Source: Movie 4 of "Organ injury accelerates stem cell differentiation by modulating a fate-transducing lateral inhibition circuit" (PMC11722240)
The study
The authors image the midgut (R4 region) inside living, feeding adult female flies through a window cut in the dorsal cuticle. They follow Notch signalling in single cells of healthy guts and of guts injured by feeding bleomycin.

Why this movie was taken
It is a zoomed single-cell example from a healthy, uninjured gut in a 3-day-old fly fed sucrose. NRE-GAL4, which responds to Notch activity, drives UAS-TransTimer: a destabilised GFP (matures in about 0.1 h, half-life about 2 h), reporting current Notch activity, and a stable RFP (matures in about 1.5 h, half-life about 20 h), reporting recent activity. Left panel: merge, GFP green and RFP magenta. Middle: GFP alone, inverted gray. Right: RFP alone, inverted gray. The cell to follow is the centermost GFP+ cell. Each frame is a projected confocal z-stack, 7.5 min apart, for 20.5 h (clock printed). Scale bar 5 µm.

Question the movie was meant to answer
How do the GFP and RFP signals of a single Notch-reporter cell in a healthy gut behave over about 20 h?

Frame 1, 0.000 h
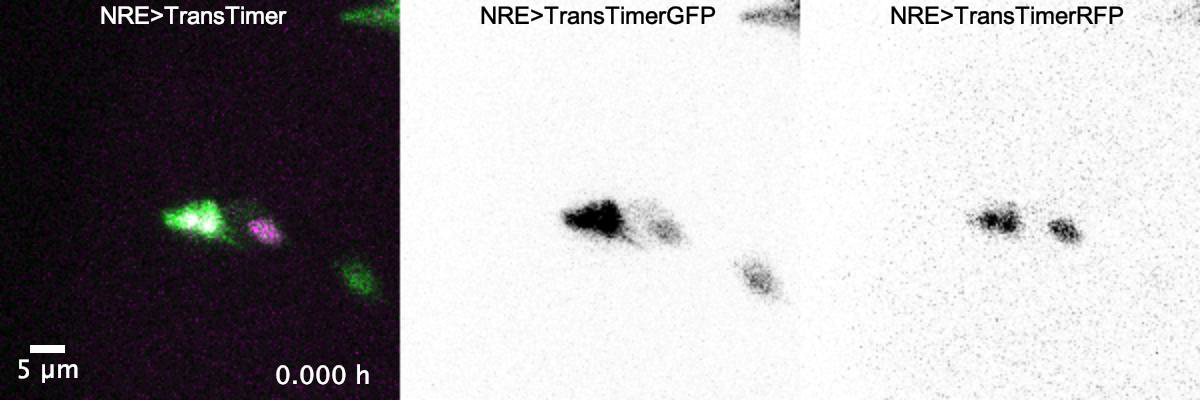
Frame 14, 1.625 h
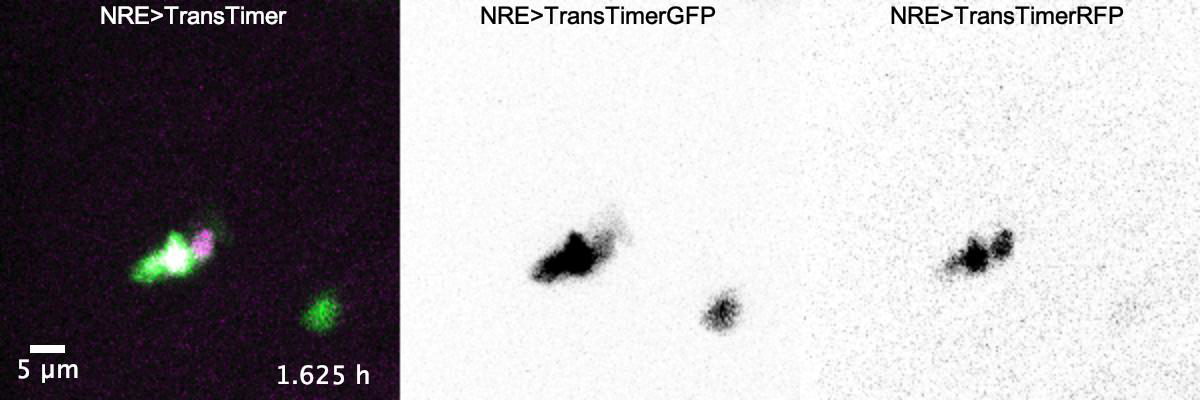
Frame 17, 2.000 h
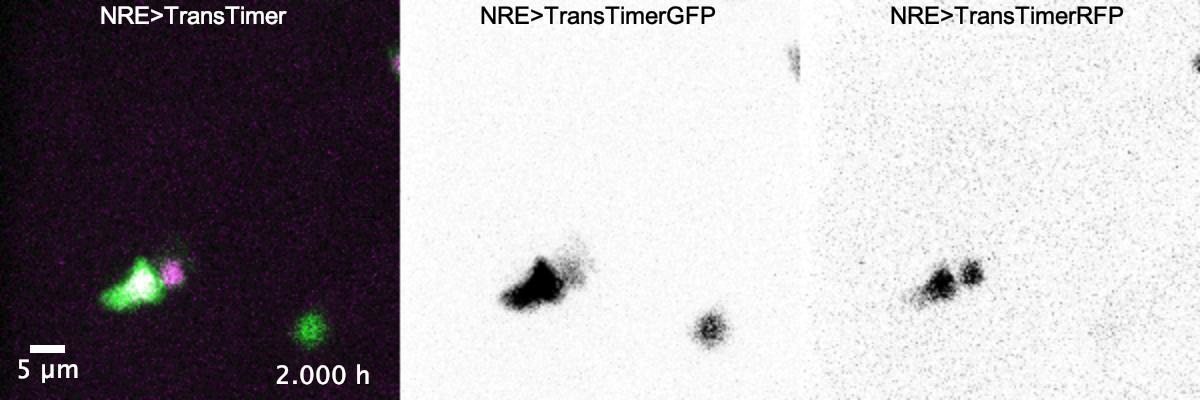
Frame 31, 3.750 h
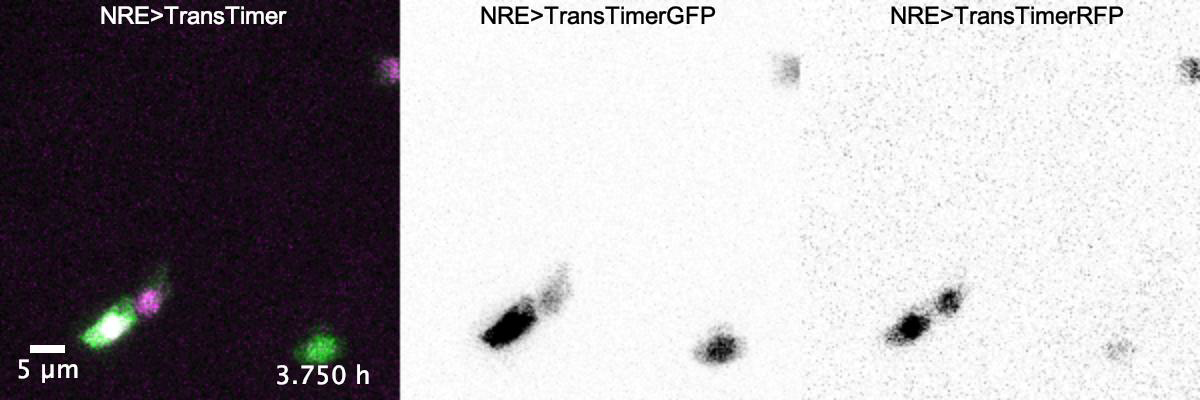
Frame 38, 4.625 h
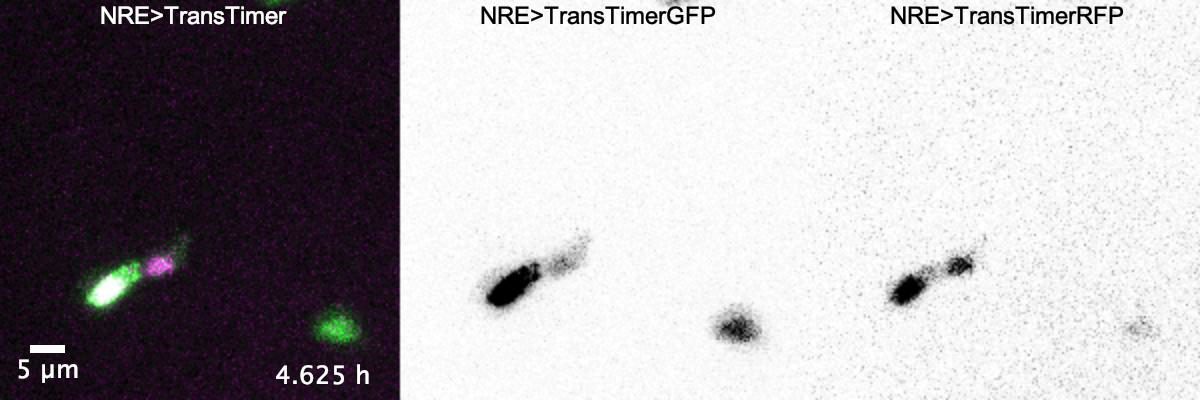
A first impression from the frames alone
A healthy-gut cell holds its Notch response for 20.5 h without a clear pulse, shut-off, division or enlargement. Seen: GFP fills the body around a compact RFP core at 0, 7.9, 13.0 and 20.5 h. Dips affect both reporters and recover within a few frames. From the stated 2 h half-life, the starting GFP would be about 0.1% by the end, so synthesis must have continued. Inference: the cell is parked in a Notch-active state rather than passing through it on the way to enterocyte fate. GFP clipping hides slow drift, and residual GAL4 smooths short pauses.

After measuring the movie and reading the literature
Gut cell keeps its Notch reporter on
In a healthy fly gut, one cell keeps its Notch reporter on for 20.5 hours while the cell touching it fades; this is real, but it is what the paper chose this movie to show and plots as 'NRE sustained'.

In a healthy fly gut, new enteroblasts respond to Notch and mature slowly. The first reader saw the central cell hold its Notch response for 20.5 h, without pulse, shut-off, division or enlargement, and inferred that it is parked.

What could not be tested comes first. There are no raw stacks, reference colour, identity or ploidy markers, or later time points, so 'parked' rather than 'slowly passing through' is untested. It is also 1 of 1 cell in one gut; my attempt to count steady cells in wide-field Movie 1 failed.

The sustained signal is real. I followed the cell through all 165 frames, separated from the neighbour it touches. My first measure proved biased towards flatness, so I repeated it in fixed regions. There, GFP and RFP have no net trend (+0.09 ± 0.18 and +0.11 ± 0.18 % per hour), but they are not strictly constant: a 15-20% trough in mid-movie is followed by a rise of about 1% per hour after 6 h. Both colours move together, and brief dips can take about 40% of RFP and return it within frames, so much of this is probably focus or movement; I cannot prove that for the slow part. Complete synthesis stops of about 2 h or more after 6 h are unlikely; shorter or partial ones are not excluded. I saw no division. Gross enlargement is absent, but the outline grows 20-25% in the last 7 h at low thresholds and the RFP core also grows.

The field holds its own controls. The touching partner falls to 35% of its RFP and 18% of its GFP, while the cell to the lower right brightens in both colours. By position that cell is the paper's Cell 1. In Movie 5, GFP fades with an apparent half-life near 5 h, slower than the protein's 2 h. Even at that rate only about 7% would remain after 20 h, so synthesis continued here. That this equals Notch activity is inference.

The paper already reports it. Figure 4g plots this cell as 'NRE sustained' and the legend repeats it. The text says 75% of healthy cells show one phase in 20.5 h and that the programme takes days. The plotted trace has a deeper trough than the clipped movie shows. The nearest outside paper, PMC8546075, already describes 'differentiation-poised' enteroblasts over 2-4 days in young healthy guts.

Verdict: real, intended and already plotted; nothing substantial is left as new.

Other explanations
1. Clipping hides a trend. For: up to 40% of GFP pixels clipped; the paper's trace, read by eye, goes about 0.70, 0.43-0.45 near 12-14 h, 0.62, a deeper trough than the 15-20% I measure. Against: no net trend in the little-clipped annulus, GFP and RFP move together, and RFP in the paper's trace falls faster than a 20-h half-life allows. Mostly optical is inferred, not shown; about 15% that part is a real slow undulation. 
2. Carry-over only, Notch already off. At a 5.3-h apparent decay about 7% would remain; the signal is near its start level. Below 3%. 
3. Short or partial pauses smoothed by GAL4. Not excluded; about 15%. 
4. Permanently parked or arrested cell. Untested; about 10%. 
5. Another NRE+ cell type. No marker; about 5%. 
Probabilities overlap with the main account and do not sum to 1.

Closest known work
PMC11722240 (source, opened): same cell, same sustained signal; does not say 'parked' in the passages read. 
PMC8546075 (FlyVAB, opened, passages; nearest outside paper): 9 ISC-EB clusters in young healthy guts followed 2-4 days; Notch slowly activated without enterocyte differentiation, named 'differentiation-poised'. Same idea, longer, coarser intervals. Left as new: only the 7.5-min sampling, and that is already in the source paper. 
PMC6277200 (Martin 2018, opened, passages): live Notch-reporter rise with a 6.9-h transition; a rise, not a plateau. 
PMC6660218 (TransTimer, opened, passages): in vivo half-lives 2.1 h GFP and 18.5 h RFP; adult esg>TransTimer progenitors mostly yellow without damage.

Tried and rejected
First segmentation merged the partner with the cell early on and made RFP seem to fall; replaced. Thresholded cytoplasm mean compresses real changes (0.74 for 0.65), so fixed regions replaced it. Counting steady cells in Movie 1 failed: 158 'peaks' included outline and scale-bar text, and the central cell was not among the long tracks; no count used. Trackers lost the Movie 6 cell and part of Movie 3, so those are judged by eye. Movie 5's 5.2-5.5 h GFP decay comes from a track with some jumps and is approximate. No duplicated frames.

